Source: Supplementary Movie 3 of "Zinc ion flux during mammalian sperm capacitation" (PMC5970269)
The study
The authors use the zinc probe FluoZin-3 AM, microscopy and image-based flow cytometry to look at where zinc ions lie in mammalian sperm, mainly boar, and whether this relates to capacitation, the maturation sperm need before they can fertilise.

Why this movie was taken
It pairs zinc labelling with the movement of the same live sperm 30-60 min into in vitro capacitation (species not stated for the movie; probably boar). Left, "Zinc": a single still fluorescence image (green, zinc probe; 2.0 s exposure, so moving parts may blur), which does not change. Right, "DIC": video of the same field, output at 30 frames per second. Labels name zinc patterns: signature 1, head and whole tail; signature 2, medium-level signal in head and tail midpiece; signature 3, midpiece only. The scale bar length is not stated for this movie and no clock is printed. The supplement's description list numbers the movies differently; its matching entry is Movie 2.

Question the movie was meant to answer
How does each labelled sperm move, if at all, and does movement differ between zinc patterns?

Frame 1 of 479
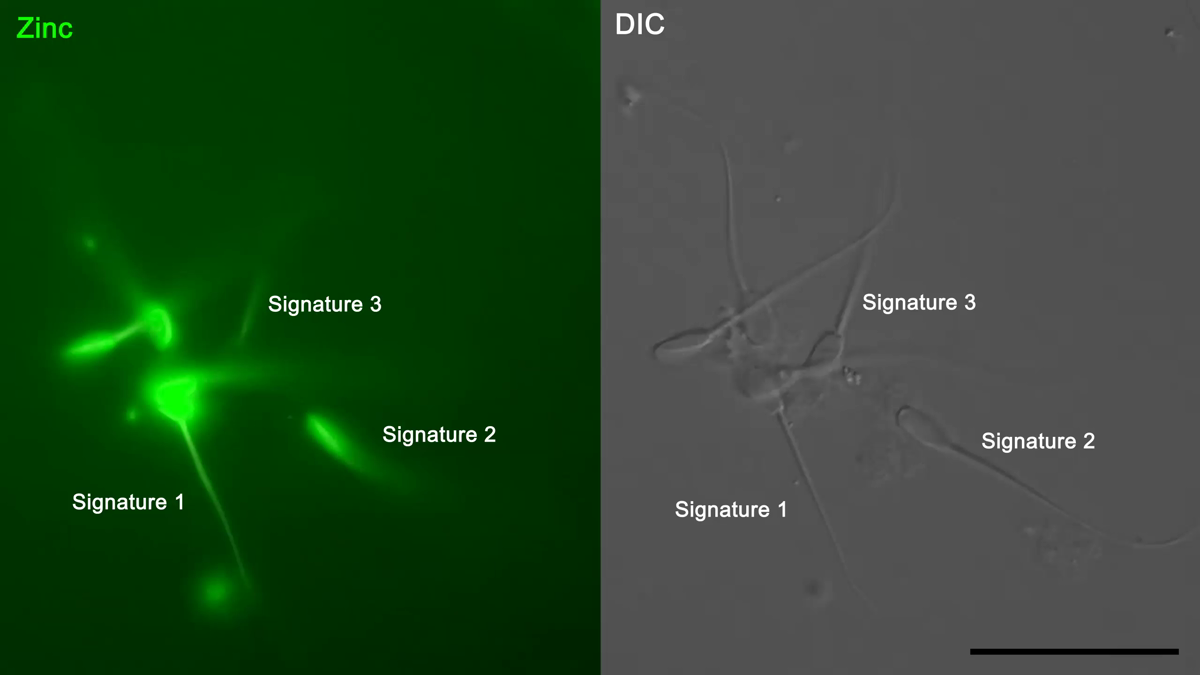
These are live mammalian sperm, probably boar, gathered head to head 30-60 min into in vitro capacitation. Each has a flattened head carrying DNA and the acrosome, a midpiece wrapped in mitochondria, and a long flagellum in which dynein motors slide microtubules to make bending waves. From other work, bicarbonate and calcium drive capacitation through cAMP and PKA, changing the flagellar beat and readying the acrosome; zinc is thought to restrain this, partly by blocking proton channels, so its loss would release the brake.

FluoZin-3 reports accessible zinc, which differs among these neighbours. The signature 1 sperm is bright in its head and along its tail, signature 2 has moderate signal in head and midpiece, and signature 3 keeps only a faint midpiece streak, its DIC-visible head nearly dark. The movie asks whether these states go with different movement.

One DIC frame cannot show beating. Still, the signature 1 tail is straight and stayed sharp through the 2 s zinc exposure, which suggests it was still, whereas hazy signal beside other cells could be sweeping tails or defocus. Several heads crowd together at the centre, probably agglutinated or stuck to the glass, so any beating there may bend or pivot cells rather than carry them away.

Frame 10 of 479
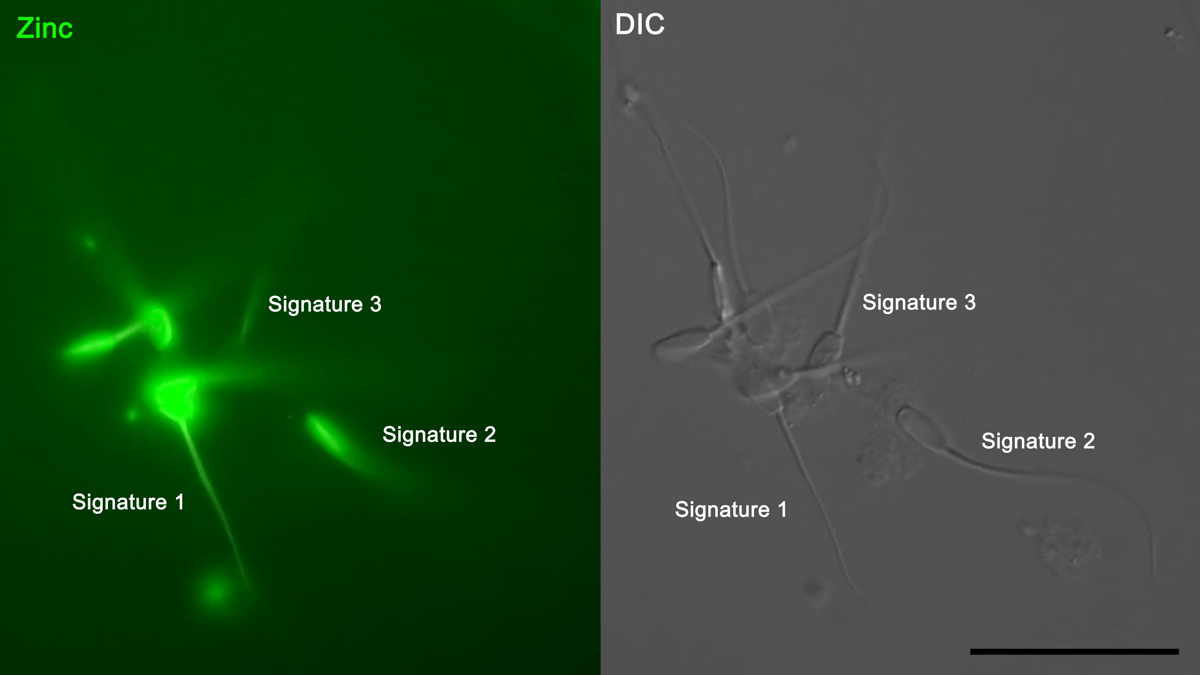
Dynein is actively bending several flagella while their heads stay anchored, so the force that would drive swimming is spent on sweeping the tails and rocking the heads. The signature 2 sperm keeps its head in place as its tail alternates between nearly straight and strongly curved, so a moderate zinc signal in head and midpiece is compatible with beating. The unlabelled sperm left of the cluster also sweeps its tail, and its head switches between broad and edge-on views, so it is rolling about its long axis.

The signature 1 tail is nearly straight but not motionless: it bends one way around frame 4 and back by frame 7, by about a sixth of a head length, which weak dynein activity or passive shaking would explain. The signature 3 midpiece holds its angle; its distal tail overlaps a neighbour's, so its beating is unresolved.

A free swimmer arrives head first at the cluster, tail trailing. It covers about 2.6 head lengths between frames 8 and 9, roughly 23 µm if a boar head is near 8.7 µm (PMC8064074). At 30 frames per second that is almost 700 µm per second, far above average boar speeds of up to about 92 µm per second (PMC8301001), so playback is probably faster than life. Its zinc state is unknown, and whether it sticks remains to be seen.

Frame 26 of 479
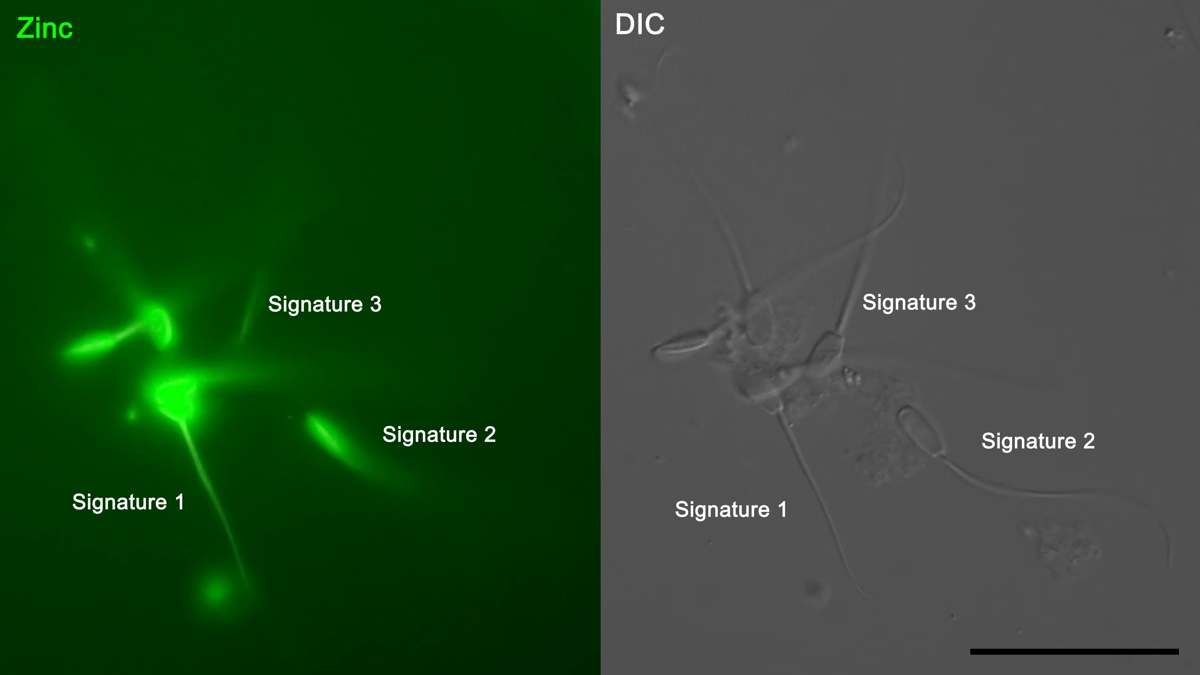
The free swimmer passes through or over the cluster without being caught. Its head rolls to a broad oval at the left-hand sperm's neck, its flagellum throws a strong bend, and it turns and leaves past that sperm's head within about 6 frames. Meeting the cluster is therefore not enough to trap a sperm. As it leaves, at frames 13-14, signature 3's midpiece is pushed aside by less than a tenth of a head length and springs back, so the visitor probably touches the group or stirs the fluid close to it.

The anchored cells keep beating without progress. The signature 2 tail still alternates between extended and hooked. The left-hand sperm still sweeps and rolls; its apparent match in the zinc still is bright in head and proximal tail, so strong head zinc need not stop the motor. The sperm whose tail points away from signature 1 also switches between curved and straight, which fits the haze beside its bright head.

Signature 1 now clearly moves: its tail bows at frames 12, 15, 17, 21 and 25, its far part fading from focus, and straightens in between. The bows continue after the visitor has gone, so weak beating is likely. Apart from its nudge, signature 3 is steady, its faint distal tail showing no clear beat, so losing head zinc does not by itself predict vigorous movement here.

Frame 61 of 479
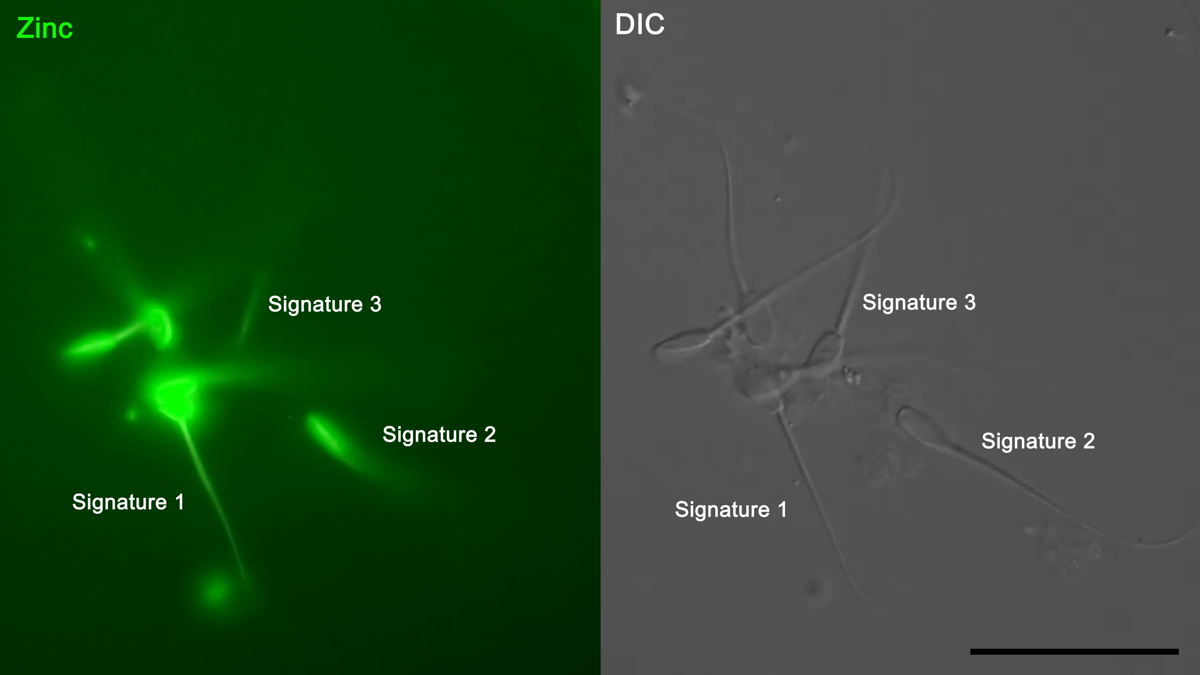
The tethered sperm keep working their motors over roughly 1.2 s of playback, and none gains ground. The signature 2 flagellum goes from a deep downward curve to nearly straight, and its head turns from a full oval to a narrower, tilted profile. The cell is therefore rolling or tipping as well as bending, probably because its beat has an out-of-plane component that twists it at its attachment.

A sperm not described before, with its tail pointing up from the cluster, also beats. Its flagellum swings from side to side and reverses curvature; the likely match in the still has a bright head and a hazy tail, as a sweeping tail would give. The left-hand sperm still rolls and sweeps.

Signature 1 bows repeatedly, most at frames 33, 35, 39 and 45-49, and straightens in between. The sperm opposite holds its midpiece flat during the bows at 33 and 39, yet signature 1 is straight when that midpiece lifts at 42, so a tug from this neighbour explains the bows poorly; weak beating of its own fits better. The signature 3 midpiece holds its angle, though the left-hand tail repeatedly crosses its distal tail. Beating occurs in cells with moderate and bright head zinc; whether any is hyperactivated cannot be told at this sampling.

At frame 61 every flagellum is back in its frame 1 pose, so the clip may be starting again.

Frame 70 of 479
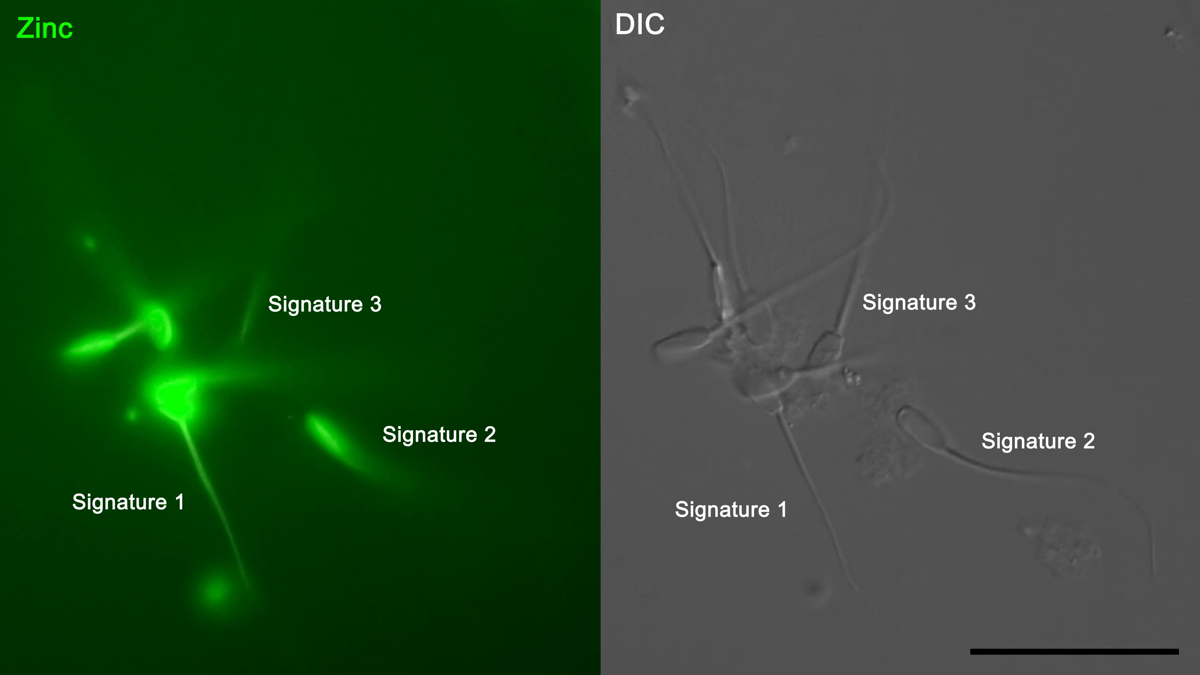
The free swimmer reaches the cluster again, driven head first by its own flagellum, but this is the earlier arrival being replayed. Every flagellum at frames 61-70 repeats its pose at frames 1-10, which beating cells and a chance visitor could not do. The footage so far is therefore 60 unique frames, 2 s of playback, and this is the same cell on the same pass, not a second visitor.

Seen again, it enters between frames 67 and 69 from the side where the left-hand sperm lies, tail trailing almost straight, and by frame 70 its narrow, edge-on head touches or overlies that sperm's neck. It moves more than half a head length in the last frame step, after about two and a half in the step before, so it slows sharply at the cluster, as it would on contact or when turning out of the plane.

The tethered cells still spend their beat in place. The signature 2 flagellum changes from almost straight to a curve with its far end turned down, and the left-hand head goes from broad to edge-on and part of the way back. When the left-hand tail swings aside, the faint distal tail of signature 3 runs nearly straight, which suggests little or no beating. Signature 1 is nearly straight here, with only slight bends.

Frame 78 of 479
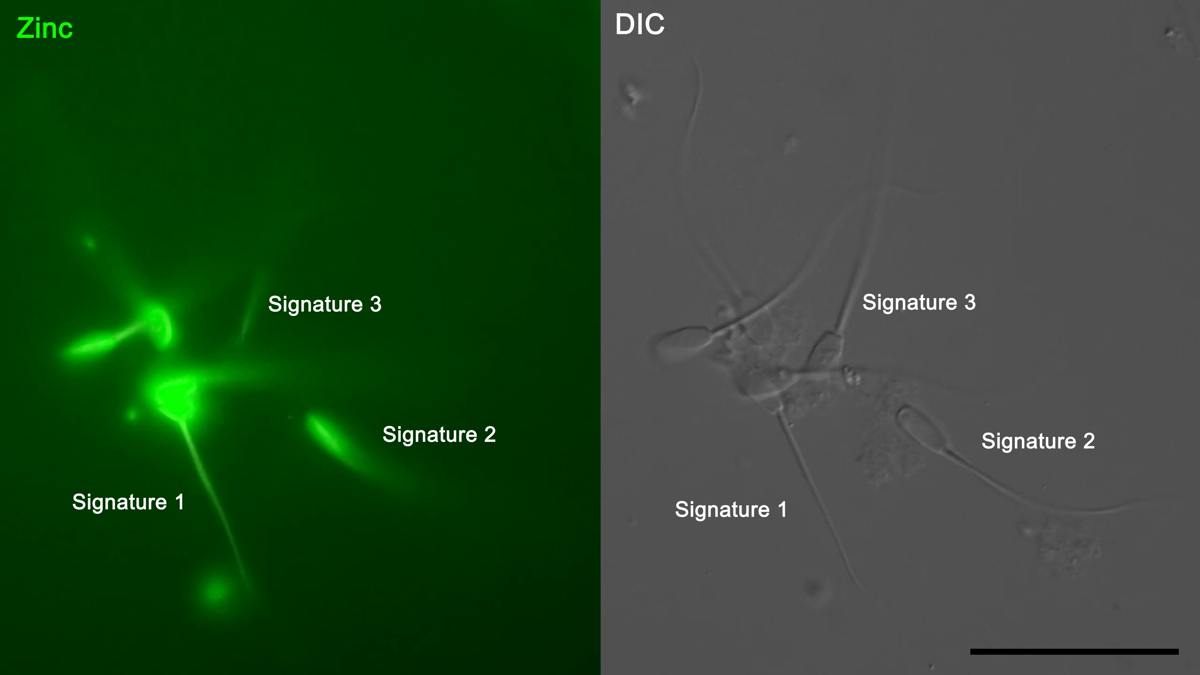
The free swimmer escapes, as in the first pass, so it was not captured where it touched or overlay the left-hand sperm's neck. Its head rolls from edge-on to broad, its flagellum throws a deep bend, and it passes over or beside that sperm's head, leaving the field tail last within about 6 frames of the previous note. Dynein-driven bending probably steered it away. Because the clip is replaying, this is one escape seen twice. Its zinc state remains unknown.

The tethered signature 2 flagellum bends both ways, its far end reversing between successive frames from 75 to 78 (down, up, down, up). Its beat is therefore at or beyond what this sampling can follow, and with playback speed uncertain too, no true rate can be given. The upward-pointing tail also reverses curvature.

With the left-hand tail partly clear, signature 3's distal tail stays nearly straight, strengthening the case that it beats little if at all. Its midpiece is only nudged briefly as the visitor leaves. Signature 1 is not still: it bows at frames 72, 75 and 77 and straightens between them, repeating the bows of the first pass.

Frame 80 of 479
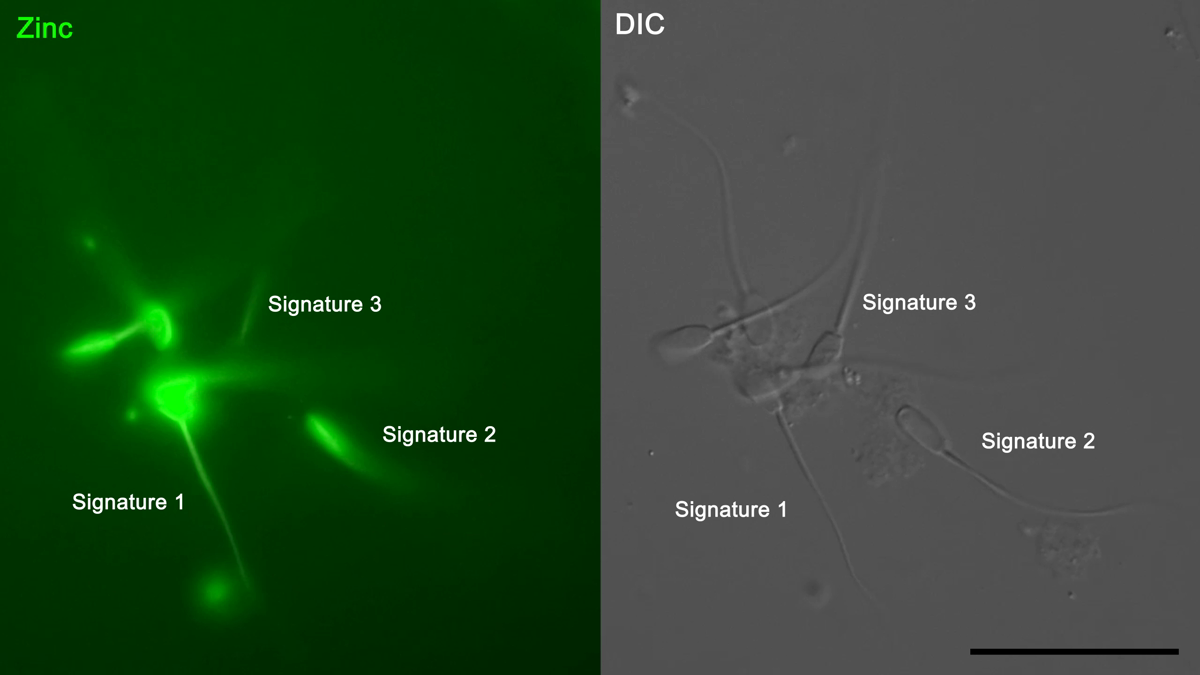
The left-hand sperm rolls back and forth within two frame steps. Its head goes from broad to edge-on and then broad again as its tail straightens and curves upward along signature 3's tail. This pairing of head roll and tail sweep fits dynein bending the flagellum out of one plane, twisting the cell about its attachment. The upward-pointing tail also beats in three dimensions: most of it leaves focus, then returns with its far end bent to the opposite side.

The sperm whose tail points away from signature 1 shifts its midpiece slightly up toward signature 3's head, while the granules beside it stay put. Its bending therefore moves even the proximal tail.

Signature 2 keeps a gentle upward curve throughout, after reversing on every frame just before, so its beat is irregular or undersampled here. Signature 3 does not visibly move; signature 1 lies essentially straight for these three frames, between two of its bows.

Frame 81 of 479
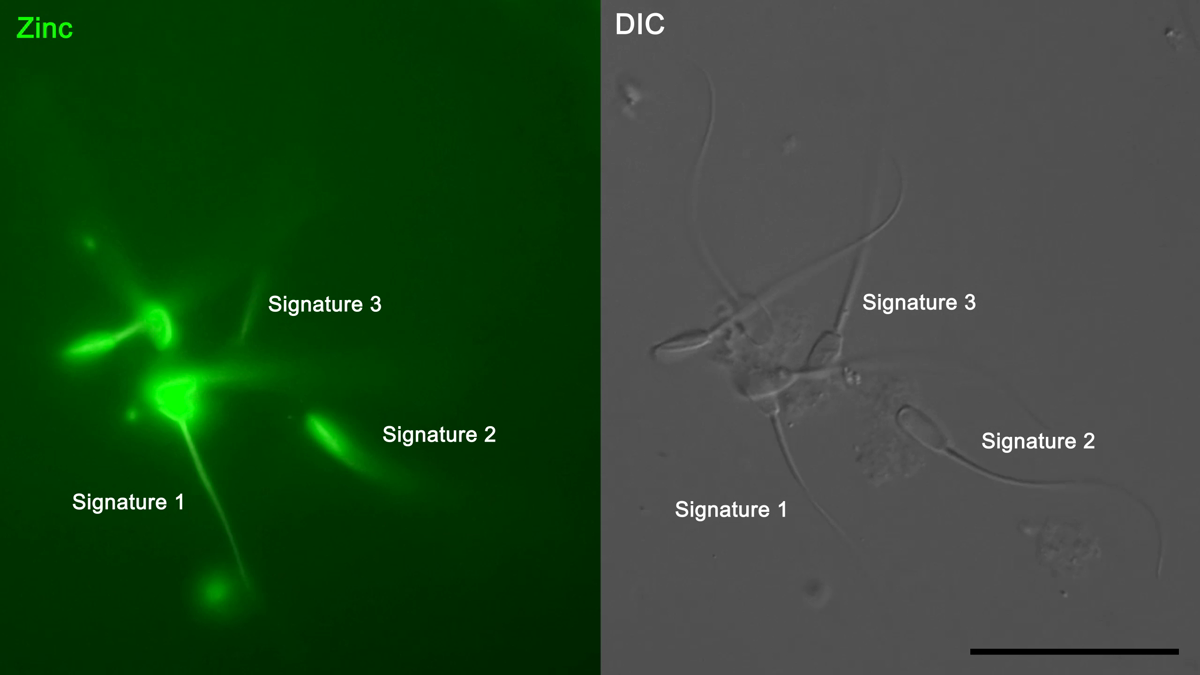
Signature 1 bows again. Its flagellum, nearly straight a frame ago, bends along its length: the neck shifts slightly, the near part stands more upright, and the farther part curves toward signature 2 and fades from focus, while granules beside the neck stay put. The same bow was there at frame 21, so this is a replayed view, but it is one of several in the pass. Because they come at irregular intervals and the visitor has already left, dynein producing weak or intermittent bends is the likeliest cause, though neighbours tugging the shared cluster or stirring the fluid could add to it. Its sharp tail in the zinc still suggests it spent most of that exposure near its straight position.

The other tethered flagella bend clearly within the same frame step. Signature 2's far end turns down from its gentle upward curve. The left-hand sperm rolls edge-on as its tail tip curls back across signature 3, and the upward-pointing tail takes an S shape, as a travelling bend would give. The tail opposite signature 1 arches downward.

Signature 3's head and midpiece hold still, so it is the least active labelled cell.

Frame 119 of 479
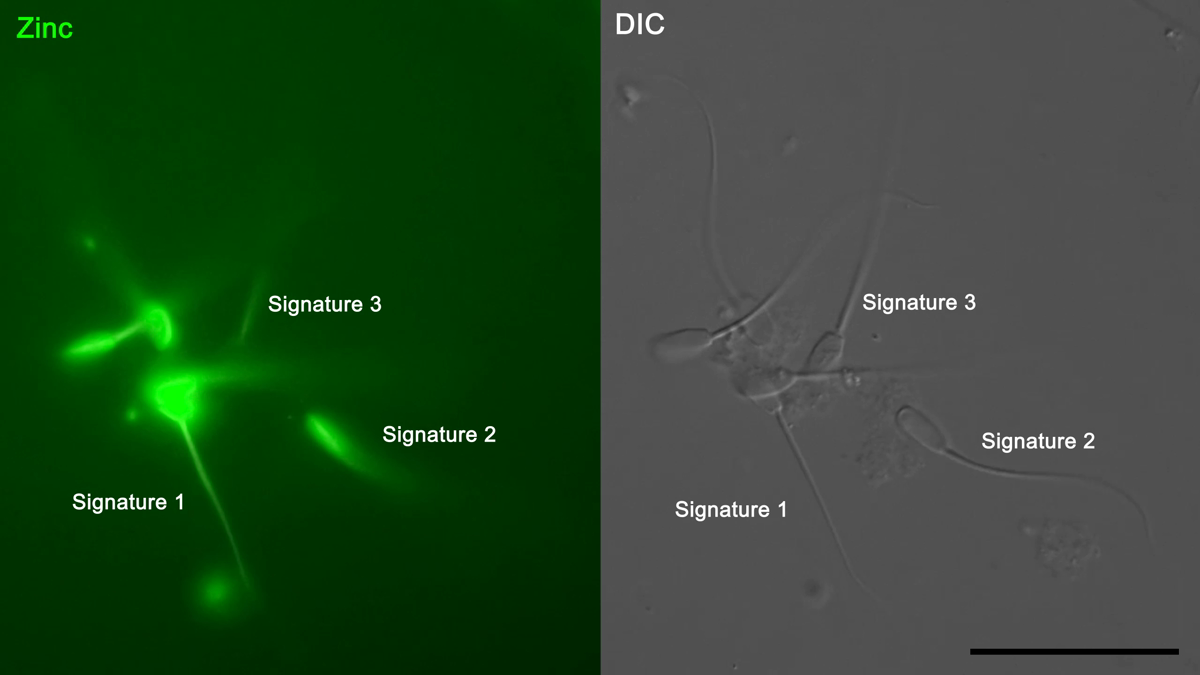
Dynein in the left-hand sperm appears to drive a repeating, stereotyped cycle. Its head is edge-on when its far tail curls up across signature 3, and broader when the tail bows smoothly beneath that line; these paired poses recur over about 1.3 s of playback. Rolling therefore stays coupled to bending, as expected if a three-dimensional beat repeatedly twists the cell about its attachment; in mouse sperm, rolling is likewise timed by the flagellar beat (PMC4354980). The sampling is too sparse to give a beat rate.

Signature 1 springs back from its bow at once, lying straight at frame 82, but then bows again at frames 85, 93, 95, 99 and 105-109 before ending straight. Elastic recoil of the axoneme and outer dense fibres could straighten a bent tail, but something must keep bending it; weak, intermittent beating is the simplest source. Its bends are smaller and less frequent than signature 2's.

Signature 2 keeps bending both ways from a fixed head, and the upward-pointing tail swings through the focal plane before regaining an S shape. Signature 3 still holds its angle, so depleted head zinc again accompanies little movement in this cell.

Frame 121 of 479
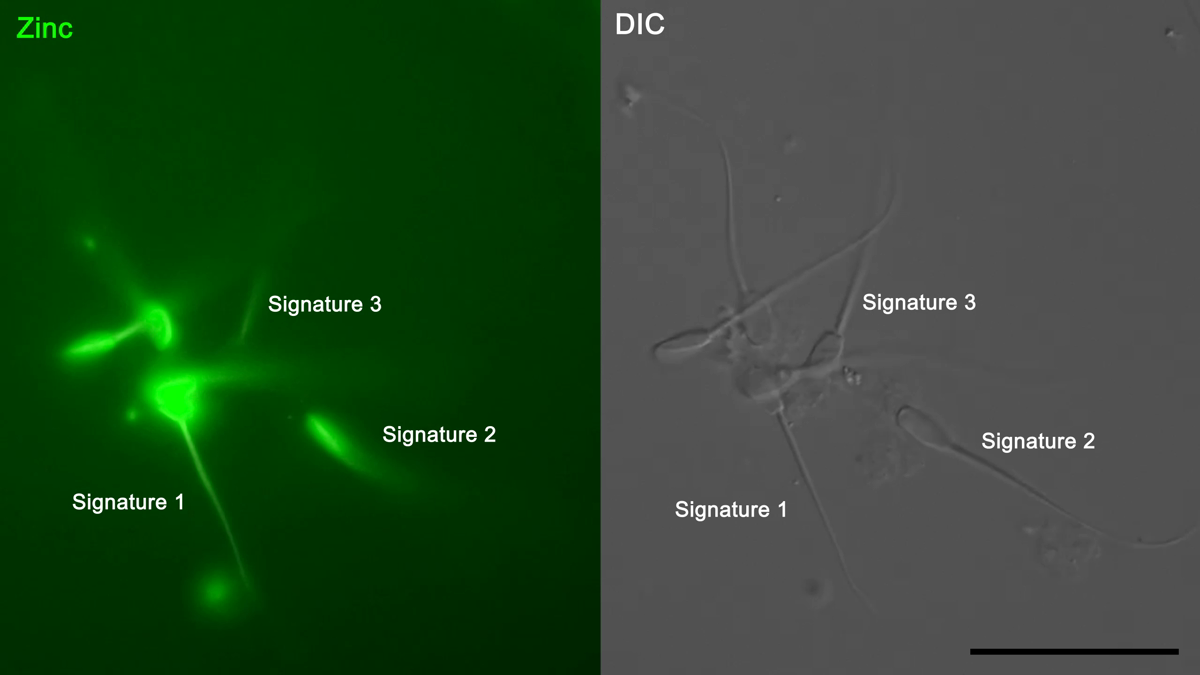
Most tethered cells change little that is new here, because the clip restarts at the last step: frame 121 repeats frames 1 and 61, so the poses on either side of frame 120 are not consecutive moments of one beat. Only the step from 119 to 120 is real motion. In it the signature 2 flagellum shifts its downward bend outward toward the tip, as a travelling bend driven by dynein would, with its head broad throughout. The turn-up of its far end and the narrower head at frame 121 belong to the start of the clip, so no half beat or rate can be read from them.

The left-hand sperm begins turning from broad toward edge-on between 119 and 120 as its tail straightens along signature 3. The sperm opposite signature 1 keeps its midpiece flat over those two frames; the raised midpiece at 121 is again the clip's first frame.

Signature 1 is straight in all three frames. Signature 3 does not visibly move.

